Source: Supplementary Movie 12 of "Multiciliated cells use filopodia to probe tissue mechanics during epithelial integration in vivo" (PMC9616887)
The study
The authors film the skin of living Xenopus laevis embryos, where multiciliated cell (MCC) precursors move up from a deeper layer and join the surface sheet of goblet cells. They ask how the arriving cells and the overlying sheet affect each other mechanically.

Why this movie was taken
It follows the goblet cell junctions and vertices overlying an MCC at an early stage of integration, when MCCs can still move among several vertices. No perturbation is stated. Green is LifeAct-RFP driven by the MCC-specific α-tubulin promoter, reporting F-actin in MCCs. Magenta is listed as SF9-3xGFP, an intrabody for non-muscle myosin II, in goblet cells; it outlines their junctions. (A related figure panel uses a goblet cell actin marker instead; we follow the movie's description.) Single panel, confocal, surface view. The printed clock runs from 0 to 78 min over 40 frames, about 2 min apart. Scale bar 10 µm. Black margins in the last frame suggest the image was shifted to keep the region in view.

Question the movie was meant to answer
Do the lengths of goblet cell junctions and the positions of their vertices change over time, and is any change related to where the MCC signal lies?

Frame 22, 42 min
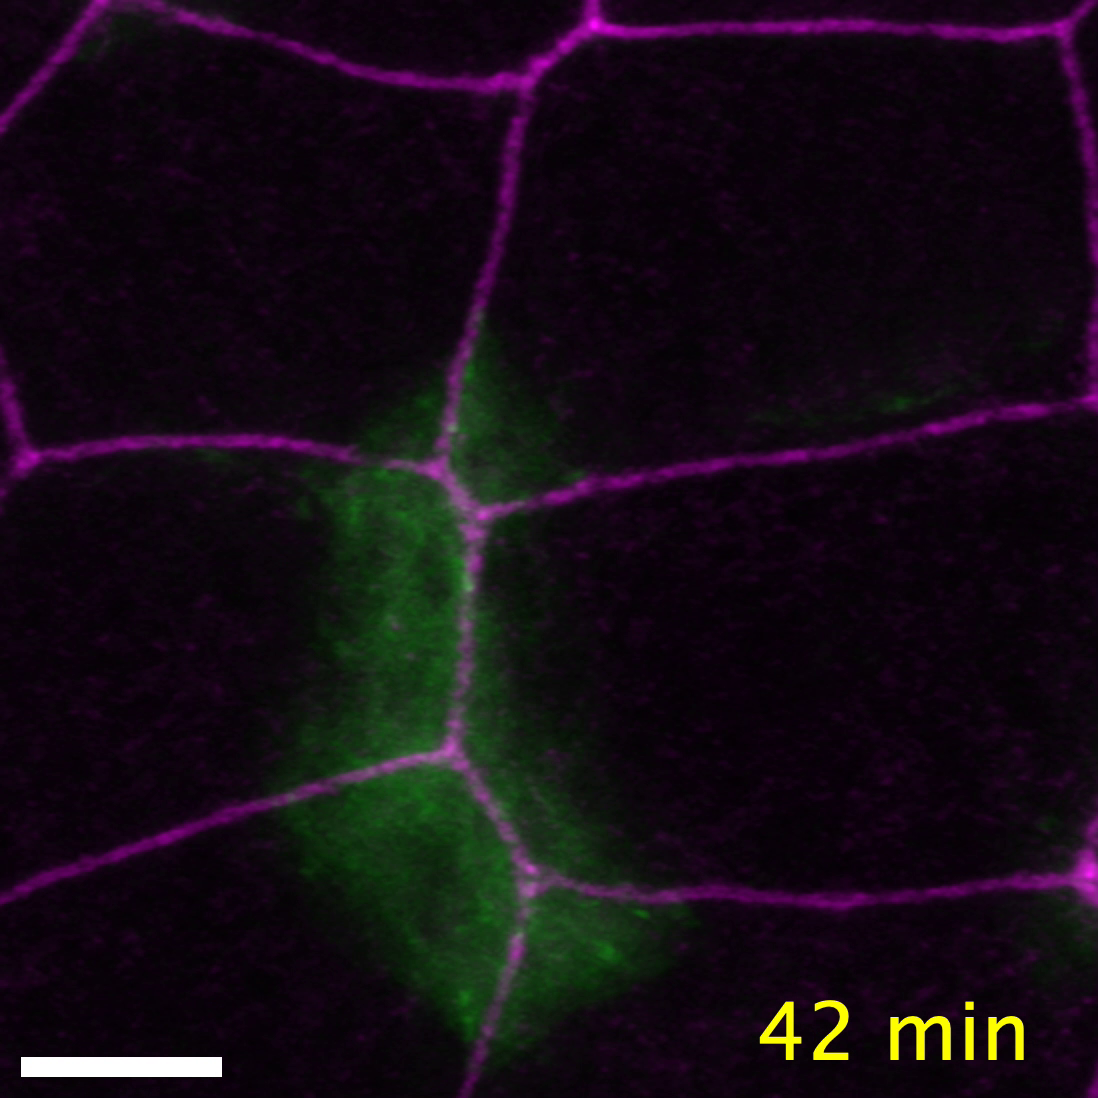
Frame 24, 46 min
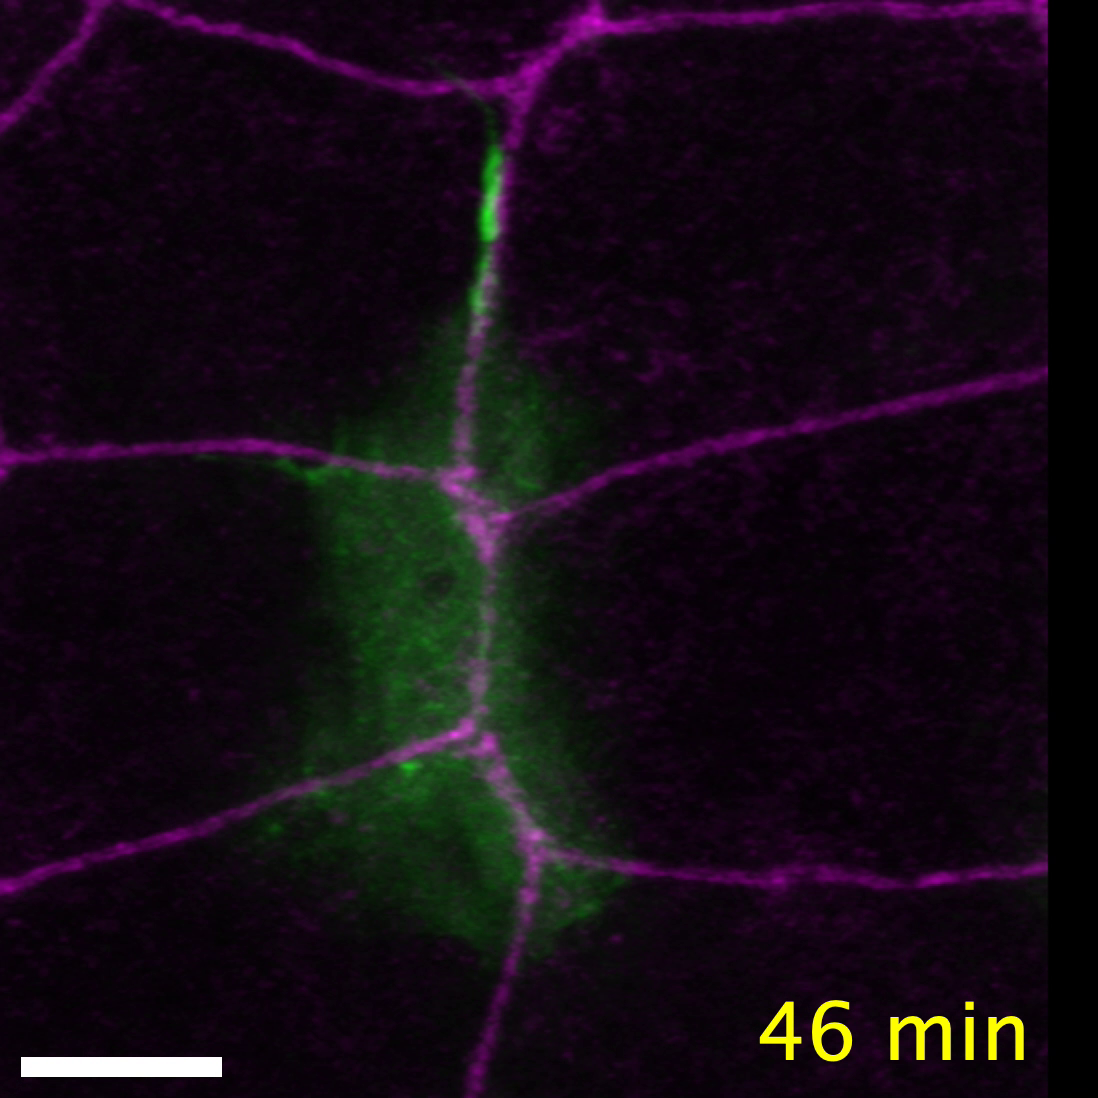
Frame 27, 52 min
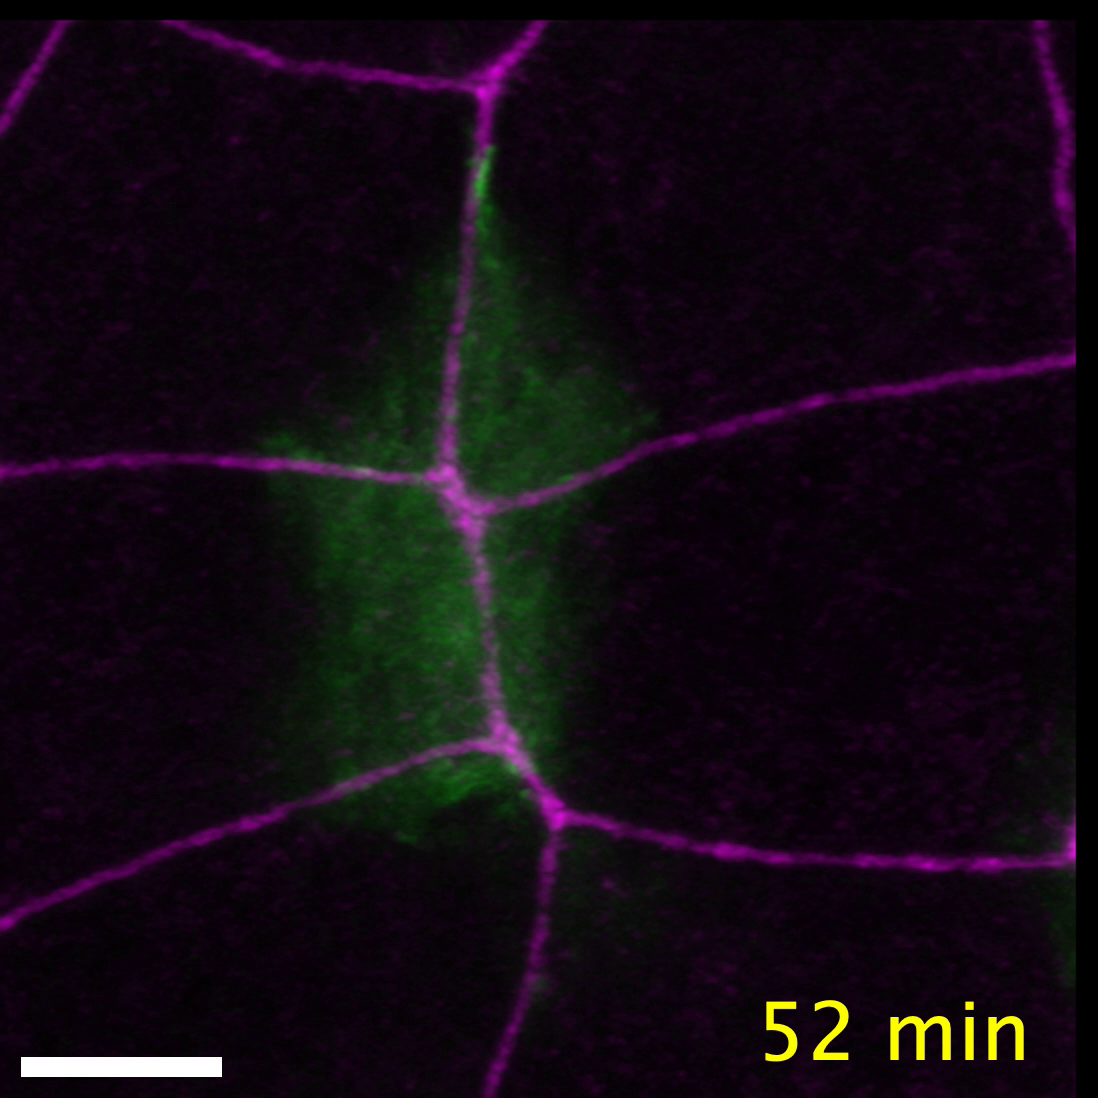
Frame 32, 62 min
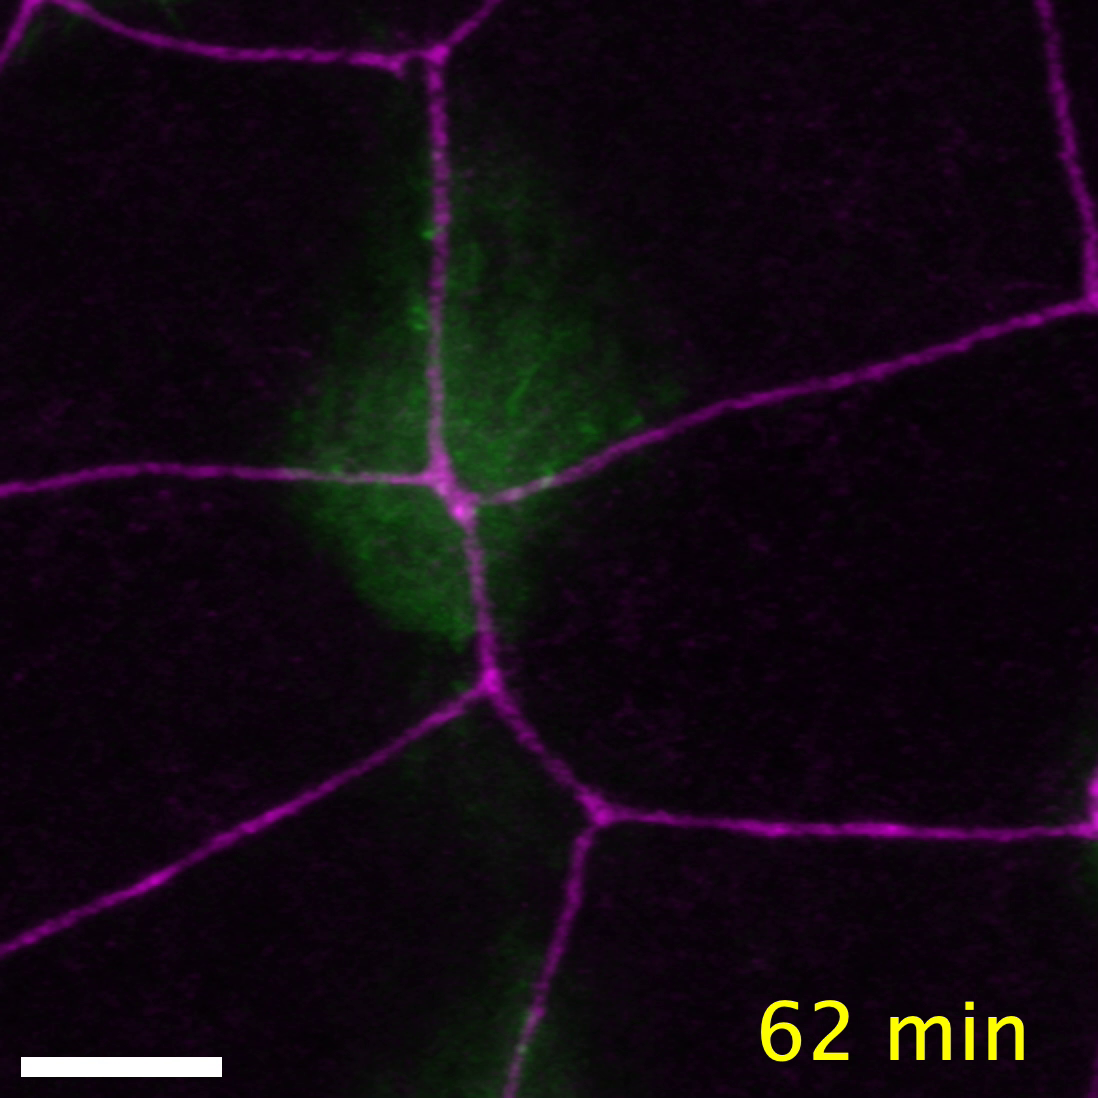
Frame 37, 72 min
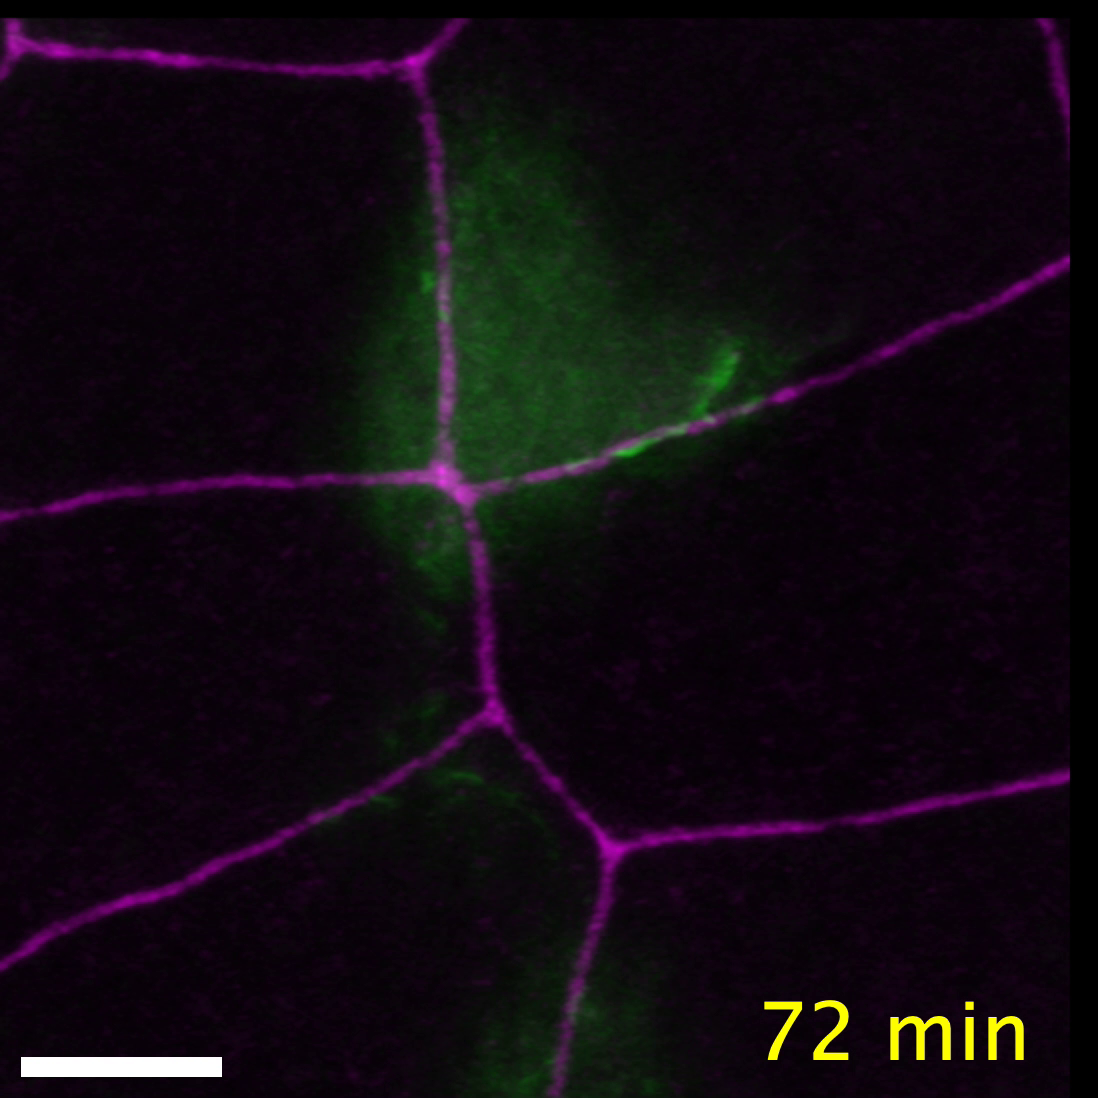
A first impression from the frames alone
A neighbour exchange appears stalled: a near-four-cell vertex persists for over 30 min. Seen: the second junction shrinks from about 5.5 to 2-3 µm and stays there from about 42 to 78 min, neither resolving into a new junction nor regrowing, while the other two junctions in the chain regrow. Myosin on it looks dense and compact from about 48 min, and the MCC stays underneath. Known: contractile junctions that shrink this far often either exchange neighbours or rebound. Inference: the MCC may hold the pair together as a high-order vertex suited to insertion, rather than merely finding one.

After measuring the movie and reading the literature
A shrunken skin-cell contact stays short above an arriving cell
In one movie of frog embryo skin, one contact between surface cells shrank to about 1.5–2 µm as a multiciliated cell moved beneath it and stayed short for about half an hour without neighbours swapping, but another short contact in the same movie, with no multiciliated cell visible beneath, stayed short for about as long.

What cannot be tested comes first: the movie ends with the multiciliated cell (MCC) still under the short junction, and nobody removed the cell or cut the junction. Whether the MCC holds it closed is untested.

What is seen, in one junction of one movie, is clear. The junction fluctuates between about 5 and 7 µm before MCC actin is visible beneath it. MCC signal arrives at 28–32 min; the junction falls to about 3 µm by 42 min and about 1.5 µm by 66–72 min, then rises to about 2.2 µm in the last two frames. It stays under 3 µm for 32–36 min without neighbours swapping, usually as two resolvable three-way vertices. Myosin on it rises to about twice the usual junction level, partly through packing. Both other junctions of the chain regrow as MCC signal leaves one of their vertices. The observation holds, except that the length is not constant.

The first reader set a refutation test: equally short junctions without MCCs lasting as long. One junction at the top of the same movie does so. It is under 3 µm for at least 32 min, equally dense in myosin, and has little or no visible MCC signal; it then reopens without exchange. In Movie 9, four of four chosen MCC-free junctions were short for about 15–30 min from the start, and three then clearly lengthened while one fluctuated. So a stall of about half an hour does not require a visible MCC. A deeper or unlabelled MCC cannot be excluded.

Some measurements go the other way. The longest Movie 9 stalls, 40–45 min, are at MCC-positive sites, several of which proceed to insertion. Others that were MCC-positive reopened. My statistical comparison of durations misclassified at least two MCC-free junctions, so I withdraw it. Active holding by the MCC remains a serious rival at about 28%.

The source paper already concludes that MCCs collapse junctions into fourfold insertion points and that losing contact reverses this. Its Supplementary Fig. 6g,h uses this movie but plots another junction. Its Supplementary Fig. 5i shows a collapse and an insertion 140 min later at one place, and 5k shows junctions still short an hour after collapse starts. Stalled, reversible exchanges lasting 15–40 min are described in other tissues. What remains new is a single unplotted example with one MCC-free junction of similar duration beside it. Following many such junctions to reopening or insertion, with and without MCC removal, would decide the rest.

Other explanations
(1) The MCC actively holds the pair closed: about 28%. For: J1 and J3 regrow after MCC loss while J2 keeps the MCC and stays short; in Movie 9, runs under 3 µm of at least 30 min were 6 of 31 with green above the cut-off and 1 of 8 below, and several MCC sites (ids 15/30, 19/39, 4/25) stayed compact, gathered dense myosin and went on to insertion; the paper's Supplementary Fig. 5i shows a collapse at 125 min and insertion at 265 min at one place. Against: the control junction in this movie lasted as long; J2 lengthens in the last two frames with green unchanged; some green-positive Movie 9 junctions reopened (23/27 from 2.1 to 7.2 µm, 10/13 to about 5–6 µm), though 23/27 lies beside an already green surface cell. (2) Goblet myosin alone, MCC coincidental: about 10%. For: the control junction is equally myosin-dense. Against: timing at MCC arrival, and the paper's averages with MCC actin rising before myosin. (3) Optical or projection artefact: about 2%. The bridge is resolved in most frames and frame shifts cannot change relative positions.

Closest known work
Nearest: PMC9616887 (opened), same movie, same mechanism and same class of persistent collapse; differs in not measuring this junction or comparing stall duration without an MCC. PMC11500814 (opened, passages): theory of stalled neighbour exchange, cites Drosophila multi-cell vertices lasting up to 15–40 min and reversible events; same behaviour without a cell beneath. PMC8211246 (opened, passages): delays in exchange raise the number of higher-fold vertices. PMC5703647 (not opened, search abstract only): myosin-dependent junction length fluctuations. PMC12274442 (not opened, search abstract only): calcium in MCC emergence. Left as new: only the measurement of one stalled junction in this movie next to an MCC-free one of similar duration.

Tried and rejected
Skeleton branch points gave spurs at J2 in frames 23–28, so vertices were curated by eye and checked with a fit. My Movie 9 comparison of durations (median 15 min, n=31 green-positive against 15 min, n=8 below cut-off, p=0.66) is not used as evidence: the cut-off is permissive (36% of all junction midpoints pass) and hand review showed it put two visibly MCC-free junctions (10/22, 21/36) in the green-positive class. Colour-segmented labels in Movie 9 drop out or sit on cell borders, the clock or the frame edge in several of the 23 runs viewed, so no outcome count over all runs is given. My J1 minimum (about 8 µm) is below the plotted value (about 10 µm), probably from different endpoints or path length.

